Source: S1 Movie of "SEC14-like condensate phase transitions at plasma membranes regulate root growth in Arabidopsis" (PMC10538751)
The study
The authors ask how SFH8, a protein found at the plasma membrane of root meristem cells, is organised there, how it relates to the kinesin-separase complex (the protease separase/ESP plus KIN7 kinesins), and whether this matters for root development.

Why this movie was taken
It is one of a set of total internal reflection fluorescence (TIRF) movies looking at SFH8 at the plasma membrane, where the shallow illumination limits imaging to the outermost root tissue. Most likely it shows SFH8 tagged at its C terminus with mNeon, in living epidermal cells of the distal root meristem, 3 to 5 days after germination; the caption does not state the line, promoter or root region. Single greyscale panel, brighter meaning more tagged protein; a very small crop (13 by 30 pixels), 500 frames. The methods give 100-ms intervals for TIRF time-lapses, but timing for this file is not stated. No scale bar or clock is visible.

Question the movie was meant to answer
How does the SFH8 signal at the plasma membrane behave over time, in position, shape and brightness?

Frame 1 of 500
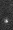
SFH8 sits here as one compact cluster on the plasma membrane of what is probably an epidermal cell in the root meristem. It shows as a single bright spot against dim membrane with no comparable neighbour. SEC14-like proteins from other systems hold a lipid in a hydrophobic pocket, exchange it at the membrane surface and help supply phosphoinositide-making enzymes. Many plant members, SFH8's relatives among them, also carry a nodulin-type domain that binds phosphoinositides, so local lipid composition could help decide where SFH8 docks. Weak protein-protein contacts could then gather the docked molecules into a patch. KIN7 kinesins and the protease separase are candidate partners that might position or modify it, but neither is labelled here.

The mNeon tag, if it is at the C terminus as seems likely, reports any fragment that keeps that end, so brightness alone cannot show whether the protein is intact. The cluster is only a few pixels wide, close to the optical limit, so its slight asymmetry is weak evidence of shape, and a docked vesicle could look similar. The movie can now test whether the cluster stays anchored, drifts, elongates, or gains and loses protein; loss of signal could also be bleaching or departure from the shallow illuminated layer.

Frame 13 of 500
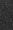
The SFH8 spot creeps only slightly along the membrane and then disappears almost at once. Through frame 11 it stays at least as bright as at the start while its centre shifts by about a sixth of its own width, so SFH8 is confined rather than diffusing freely, though not perfectly fixed. Frame 12 holds about half the signal at unchanged width, and by frame 13 only dim membrane remains, with no displaced spot or spreading halo. If the 100-ms interval applies, the loss took at most about 0.2 s.

Gradual unbinding or bleaching of a large pool should have dimmed the spot progressively. The sudden drop fits better with one or a few tagged molecules bleaching, blinking or releasing from the lipid, or with a whole cluster or docked vesicle leaving the illuminated layer together. My earlier "cluster" was therefore too firm, since the spot may hold very few molecules. Cleavage that frees the tagged end is also possible, but nothing here shows it. A return at the same site would favour blinking or a persistent docking site.

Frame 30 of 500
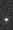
SFH8 is back at the membrane as abruptly as it left. The membrane stays dim in every frame from 13 to 29, then the compact spot stands at full brightness in frame 30. At 100 ms per frame, that is 1.7 s of darkness ended within 0.1 s. The surrounding membrane keeps its background throughout, so an interruption of the excitation is an unlikely cause.

The spot returns with nearly its earlier brightness and width, about a third of its width further along, which is where the slow creep before the loss would have carried it. One persisting object that went dark or left the illuminated layer is therefore more likely than unrelated SFH8 docking by chance. No fainter precursor builds up, so gradual recruitment explains this poorly. A few tags recovering from a shared dark state, or a preassembled cluster or vesicle re-entering the layer, both remain possible. If these are the same molecules, permanent bleaching did not cause the earlier loss. Repeated on-off cycles along the same path would strengthen this case, but would not by themselves separate binding from blinking.

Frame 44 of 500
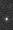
SFH8 stays gathered on the membrane while creeping slowly along it. The spot is present in every frame from 30 to 44, about 1.4 s at 100 ms per frame, and its centre advances by about a fifth of its own width, in the same direction as the shift across the dark spell. A peripheral protein held only by freely diffusing lipids would usually wander farther in that time, so SFH8 is probably restrained, but by something that moves. As a cytoplasmic-side protein it cannot grip the cell wall directly; a lipid nanodomain, self-association, or a partner tied to the cortical cytoskeleton could hold it. A docked vesicle remains possible.

The outline changes from frame to frame without a consistent direction, so it shows neither elongation nor splitting. Frame 44 alone has about 30% less signal and looks narrower. That could mean some tagged SFH8 has left or gone dark, but one frame is within the flicker expected from a source this small. Sustained narrowing or stepwise dimming would support real loss.

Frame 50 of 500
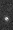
SFH8 keeps creeping along the membrane as one patch, and the dimming at frame 44 did not last, so it no longer suggests that protein was lost. Signal is back at its earlier level from frame 45, and by frame 50 the patch looks uneven while its total signal is unchanged. Since it reappeared 2 s earlier (at 100 ms per frame), its centre has advanced by about a third of its own width in one direction. That is far less than free lipid diffusion would allow, which strengthens the case for a restrained pool, and the steady heading suggests that whatever restrains it is itself moving.

The brightest part shifts within the patch from one frame to the next, without a steady direction. A few tagged molecules flickering independently, or jostling inside a small lipid or protein nanodomain, could do this, and so could photon noise from a dim source. The gap inside the patch at frame 50 is too small to read as a ring or as a cluster splitting. Neither lasting growth nor filament formation is evident.

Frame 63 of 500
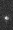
SFH8 continues along the membrane without losing protein. Over 3.3 s since it reappeared (at 100 ms per frame) its centre has advanced by about half its own width, always the same way, and no signal separates from it. The confinement, whether a lipid nanodomain, self-association or a bound partner, holds for seconds while it travels. A vesicle moving just under the membrane is still possible, and so is slow movement of the whole root.

The uneven patch of frame 50 is compact again by frame 52, so it was not growth. Total signal is level from frame 51 to 63; at frame 63 one side is dimmer, but the sum is not. That is compatible with a few tags flickering, or with noise; the cross-like outlines do not show cluster structure. No frame goes dark, so rapid blinking of a single tag looks less likely, though a long-lived single emitter is not excluded. Persistent dimming after frame 63 would suggest partial bleaching or unbinding.

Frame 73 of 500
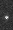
SFH8 moves on along the membrane at the same slow pace, and the pool shows at most a small loss. The side that was dim at frame 63 is bright again by frame 73, so it was flicker, but the total is now about 10% lower than around frame 60. That is too little to separate early bleaching or unbinding from a slight change in depth, because TIRF excitation falls off steeply with distance from the coverslip.

In the 4.3 s since it reappeared (at 100 ms per frame), the centre has advanced by about three quarters of its own width. If the patch is close to the optical limit, roughly a quarter of a micrometre across, this is about 0.04 µm per second. Kinesins in other systems commonly move cargo faster, so fast hauling along a microtubule is not seen here, but slow transport or a moving tether is not excluded. Root or stage movement could also do it. The darker centre at frame 73 is too small to indicate a ring-shaped assembly.

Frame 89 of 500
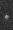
SFH8 is now losing signal as it creeps along the membrane. From about frame 77 the total declines through frame 89, ending about a quarter below its level at frame 73, over 1.2 s at 100 ms per frame. The decline runs through many frames, unlike the single-frame flickers before it, although it could still recover.

The patch has advanced by about its own width since it reappeared, and no daughter spot or trail is visible, so SFH8 is not escaping sideways. A graded decline, rather than the all-at-once loss by frame 13, fits several tagged molecules unbinding or bleaching in turn, and makes a lone on-off emitter less likely. It also fits a cluster or docked vesicle moving slowly deeper, away from the evanescent field. The footprint does not change, which argues against defocus; near the optical limit it would hardly shrink as molecules are lost. Complete disappearance next would favour release, withdrawal or bleaching without separating them.

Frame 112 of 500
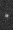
SFH8 has lost part of its signal for good over this stretch, while the patch keeps creeping along the membrane. After a partial rebound around frames 97 to 101, the total drops again by about frame 102 and stays there through 112, nearly 40% below its level around frame 60. The width hardly changes, so this is not defocus; several tags have probably bleached or unbound, and a slightly deeper position is the other option. A pool of several tagged molecules now looks more likely than a single one.

The centre advances by a bit over a third of its own width from frame 89 to 112 (2.3 s at 100 ms per frame), at the pace and heading it has had since it reappeared. The loss of signal has not altered the motion, so the remaining SFH8 is still attached to whatever carries or moves with it. This is slow for typical kinesin transport, and without a landmark root or stage drift would look the same. The bright core from frames 97 to 104 is flicker within the patch.

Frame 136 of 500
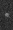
SFH8 travels on as one patch without further loss of signal. The bright core of frame 112 is gone, and from 128 to 136 the patch looks dimmer and more even, but it is also slightly broader, and its total stays at the level of frame 112. The light is spread rather than lost, so slight defocus, or a somewhat wider distribution of the same protein, explains this better than bleaching or unbinding. A brief brightening around frames 122 and 123 is within the flicker.

The centre advances by about two fifths of its own width over these 2.4 s (at 100 ms per frame), on the same heading and at the same pace as before. Motion this steady over 10 s is unlike the jiggling of a tethered patch or a random walk. It fits slow directed movement of a cluster or vesicle, or uniform root or stage drift. The changing corners, and the faint extension at frame 136, are no stronger than noise and do not show SFH8 growing into a filament.

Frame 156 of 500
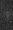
SFH8 loses its compact patch by blurring out, about 12.6 s into the visible spell (at 100 ms per frame). It is bright and compact at frame 143, then broadens from 146, and by 153 it is nearly twice as wide and much dimmer at its centre; by 156 it leaves only a trace barely above the noise in a single frame. Until about frame 155 the summed light over the blurred area stays close to its earlier level, so most of the tagged protein is still there and still illuminated.

This takes about 1.3 s and differs from the near-instant, unblurred loss by frame 13. Bleaching, unbinding or a simple move out of the evanescent field would dim the spot without spreading it. A shift of focus or of the membrane relative to the focal plane fits best. Dispersal of SFH8 along the membrane would also keep the total, so it is not excluded. The peak at 143 does not clearly exceed earlier ones, so vesicle fusion has little support. A quick return of the compact patch would favour focus over dispersal.

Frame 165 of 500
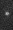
SFH8 is back as a compact patch, and the way it returns suggests that it never dispersed. Only a faint, broad haze remains from frames 157 to 161; a dim, blurred patch appears at 162, tightens and brightens by 163, and is at high brightness by 165. At 100 ms per frame, the recovery takes about 0.4 s and replays the earlier blurring in reverse.

The total returns to its level before the blur, and the patch reappears a little further along, where its steady creep would have carried it. Protein that had spread along the membrane could hardly regather so fast, so dispersal looks unlikely. More probably the same pool moved out of and back into focus, through root movement, focus change or local membrane displacement. The recovered brightness also argues against bleaching or large-scale unbinding. A new cluster or vesicle arriving from the cytoplasm would have to match both brightness and position. With no second spot for comparison, local and whole-sample movement cannot be separated. The dark centre is not evidence of a ring.

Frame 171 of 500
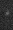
SFH8 is fading again within about a second of its return, this time without blurring. The patch stays bright from frame 165 to 168, weakens at 169, and holds only about half its signal by 170 and 171. At 100 ms per frame, that is about 0.3 s, faster than the roughly 1.3 s loss that ended at frame 156, but still graded rather than all at once.

The patch keeps its shape and sends no signal along the membrane, so SFH8 is probably not escaping sideways, and a focus change of the earlier kind does not explain this. Several tags going dark or unbinding in quick succession fits, and so does one retained pool or docked vesicle sinking a little in the evanescent field. Recovery within seconds would favour depth or reversible dark states over loss. The bright core at 168 lasts one frame with no halo after it, so it does not indicate vesicle fusion.

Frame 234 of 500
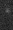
SFH8 travels about one patch width further along the membrane in these 6.3 s (at 100 ms per frame), and a second source flashes on its path. The half-lost signal comes back by about frame 178, so that fade was reversible. From about frame 181 the patch is broader, with the same total in a wider spot, as expected for slight defocus; a small decline follows by 234. The centre advances evenly and in the same direction as before, without a pause or a gap, so this is one continuing object. Directed movement fits, as does steady root or stage drift.

From frame 188 to 190 a separate spot lights up nearly two patch widths ahead, almost as bright at its peak in frame 189, and is gone after about 0.3 s. The main patch keeps its signal meanwhile, so it did not split. The flash is probably SFH8 docking briefly, or a vesicle touching the membrane. It lies on the line the patch is following, which may hint at a shared track, although one flash could be chance.

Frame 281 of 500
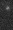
SFH8 advances by most of a patch width over these 4.7 s (at 100 ms per frame), toward a place on the membrane where another source keeps flashing. From frame 236 to 243 a spot lights up about one patch width ahead, where the flash of frames 188 to 190 appeared, although the patch has moved most of its own width in between. The two signals merge and make it look elongated or jump forward; after 243 the patch alone remains, on its steady course. As it reaches that place around frame 281, its signal rises by about a quarter.

A site that stays put while the patch approaches argues against root or stage drift, which would move both together. A fainter source at the edge of view agrees: it is lit from 270 to 279, where brief flashes came around frames 80 and 118, far earlier on the patch's path. Movement relative to the membrane is therefore more likely, though different molecules could flash at each time. The repeating site may be a docking hotspot, and the rise at 281 may be SFH8 joining there or mere overlap.

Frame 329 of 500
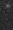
SFH8 keeps travelling along the membrane as one patch, so the protein stays gathered while its confinement moves. The rise seen as it reached the flashing site around frame 281 is gone by about 287, so no lasting addition of SFH8 is shown. The centre seems to slow at that point, partly because the extra signal had pulled it forward, and then moves on; over the whole 4.8 s (at 100 ms per frame) it covers most of its own width, as before.

A further shift at the same average pace is hard to explain by flickering tags or a random walk. It favours slow directed motion, perhaps through coupling to the cortical cytoskeleton, and the flashes that recur at unmoving places make root or stage drift less likely. Slow motion does not show that KIN7 is pulling.

Signal is about 15% lower from frame 313 onward, with the width unchanged, so some bleaching or unbinding is possible but, given earlier reversible dips, not shown. The two-lobed core at 297 is absent by 305, so the patch did not split.

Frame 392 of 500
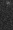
SFH8 is still being carried along the membrane as a single patch, at the same pace as before, while its signal slowly weakens. The centre covers about one patch width by frame 392 (6.3 s at 100 ms per frame), and the heading has stayed nearly the same since the start, so the path is close to straight. Random diffusion or flickering tags would hardly produce that. A link to a cortical microtubule, its growing end or a slow motor could, but no cytoskeleton is labelled. Steady root or stage drift would leave the same track, but fits poorly with flashes recurring at fixed places.

The total falls by a further sixth to a quarter across this interval, extending the weakening that began near 313. The patch is no broader than at 329, so defocus is not the cause. This lasts longer than earlier dips, making gradual bleaching or unbinding plausible, though a slow change in depth also fits. The uneven lobes change between frames, and a faint spot behind the patch at 343 is gone at once, so they do not show the patch splitting or forming a filament.

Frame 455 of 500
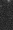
SFH8 keeps moving along the membrane as one compact patch, and its signal partly recovers on the way. The centre advances another patch width at the usual pace, until from about frame 434 the crop edge begins to cut through it and its shape cannot be trusted. The total rises by about a quarter by frame 413 and stays up, so part of the long dimming was reversible, as with a change in depth or tags in a dark state. A flare of about half the signal again, centred just behind the patch, lasts only frames 417 and 418; brief docking or a passing vesicle could do this.

The faint source at the side of the view flashes around 429, 445 to 448 and 454 to 457, at the place where it was lit from 270 to 279. The patch has moved about three of its own widths since then, so the repeated place argues that SFH8 moves relative to its surroundings, not with a drifting root. Slow directed transport, perhaps guided by the cortical cytoskeleton, is now the better reading, although no track is labelled. The faint patch behind at 414 is too brief to show shed SFH8.

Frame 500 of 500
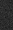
SFH8 most likely travels out of the imaged strip of membrane as an intact patch, leaving nothing detectable along its track. Its centre crosses the crop edge at about frame 445, and the part still in view shrinks over the following seconds until only dim membrane remains at 500. The fade follows what steady motion at unchanged brightness would give, so no release, bleaching or sinking is needed, though none is strictly excluded once the patch is out of view.

No trail or lasting new spot marks the vacated path, so SFH8 moved with whatever gathers it, and shows no filament growing behind it here. The faint source at the side flickers again around frame 481, so it is a recurring event at one place and not noise in a single frame. Overall, SFH8 crept one way at a nearly constant pace through all 44 s before it met the edge (at 100 ms per frame), including the early dark spell. Slow directed transport explains this best; drift of the whole root is less likely because the flashing sites stayed in place.

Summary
SFH8 sits at the plasma membrane as one compact patch, probably gathered by phosphoinositide binding, self-association or partner proteins, none of which is labelled here. Times assume 100 ms per frame. The patch creeps one way at a nearly constant pace from the first frame, about its own width every 6 s, until it leaves the field: its centre crosses the crop edge at about 44.5 s and it is undetectable by 50 s. The signal vanished within 0.2 s at 1.3 s and returned within 0.1 s at 3.0 s, further along the same line. It faded in place by nearly 40% between about 6 and 11 s, blurred out and refocused around 15 to 16.5 s, and declined slowly later with a partial recovery near 41 s. Brief flashes appeared on its path and at the side of the view, each recurring at its own fixed place.

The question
Position is clearest: SFH8 moves one way along an almost straight path at a nearly constant average pace, leaving no trail. The motion is probably relative to the membrane. A spot ahead of the patch flashed at the same place at frames 188 to 190 and 236 to 243 while the patch approached, and a side source flashed at one place between frames 270 and 457 while the patch moved several of its own widths. Root or stage drift should have moved these too. In the paper's movie of nondiffusive clusters the field shifts far less than a patch width over as many frames, so large drift is not usual there either. Shape stays compact; changing lobes and dark centres are within noise, and elongation at 236 to 243 is a second spot ahead, so neither filament formation nor splitting is shown. Brightness has both lasting loss and reversible changes. The loss by 11 s was without blurring, which fits bleaching or unbinding; the blur at 15 s kept most of the total light, which fits focus or depth. One patch cannot represent all SFH8.

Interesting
1. SFH8 keeps its pace for over 40 s, through the dark spell and the loss of signal. If the patch is about a quarter of a micrometre wide, this is roughly 0.04 µm per second, or 2 to 3 µm per minute. That is slower than growing cortical microtubule plus ends in Arabidopsis cotyledons, about 7 µm per minute (PMC5443160), and several times faster than cellulose synthase complexes, about 0.4 µm per minute (PMC6161165). A slow motor or a link to a growing filament is a low-confidence guess. Image a tubulin marker and fiducials, then add oryzalin.

2. After 1.7 s of darkness the patch returns at nearly the same brightness, where the steady pace predicts. One moving object probably persisted unseen, with moderate confidence, because background light did not fall. Since later losses are graded, many independent tags going dark together is hard to picture; a whole vesicle or cluster leaving the illuminated layer, or a very small number of tags, fits better. Alternating TIRF and deeper illumination would separate these.

3. The signal rises by about a quarter as the patch reaches the place that flashed twice ahead of it. This may be a docking hotspot on a shared track, with low confidence, as overlap with one more flash would look alike. Test with a larger field, endocytic and exocytic markers, and many tracks.

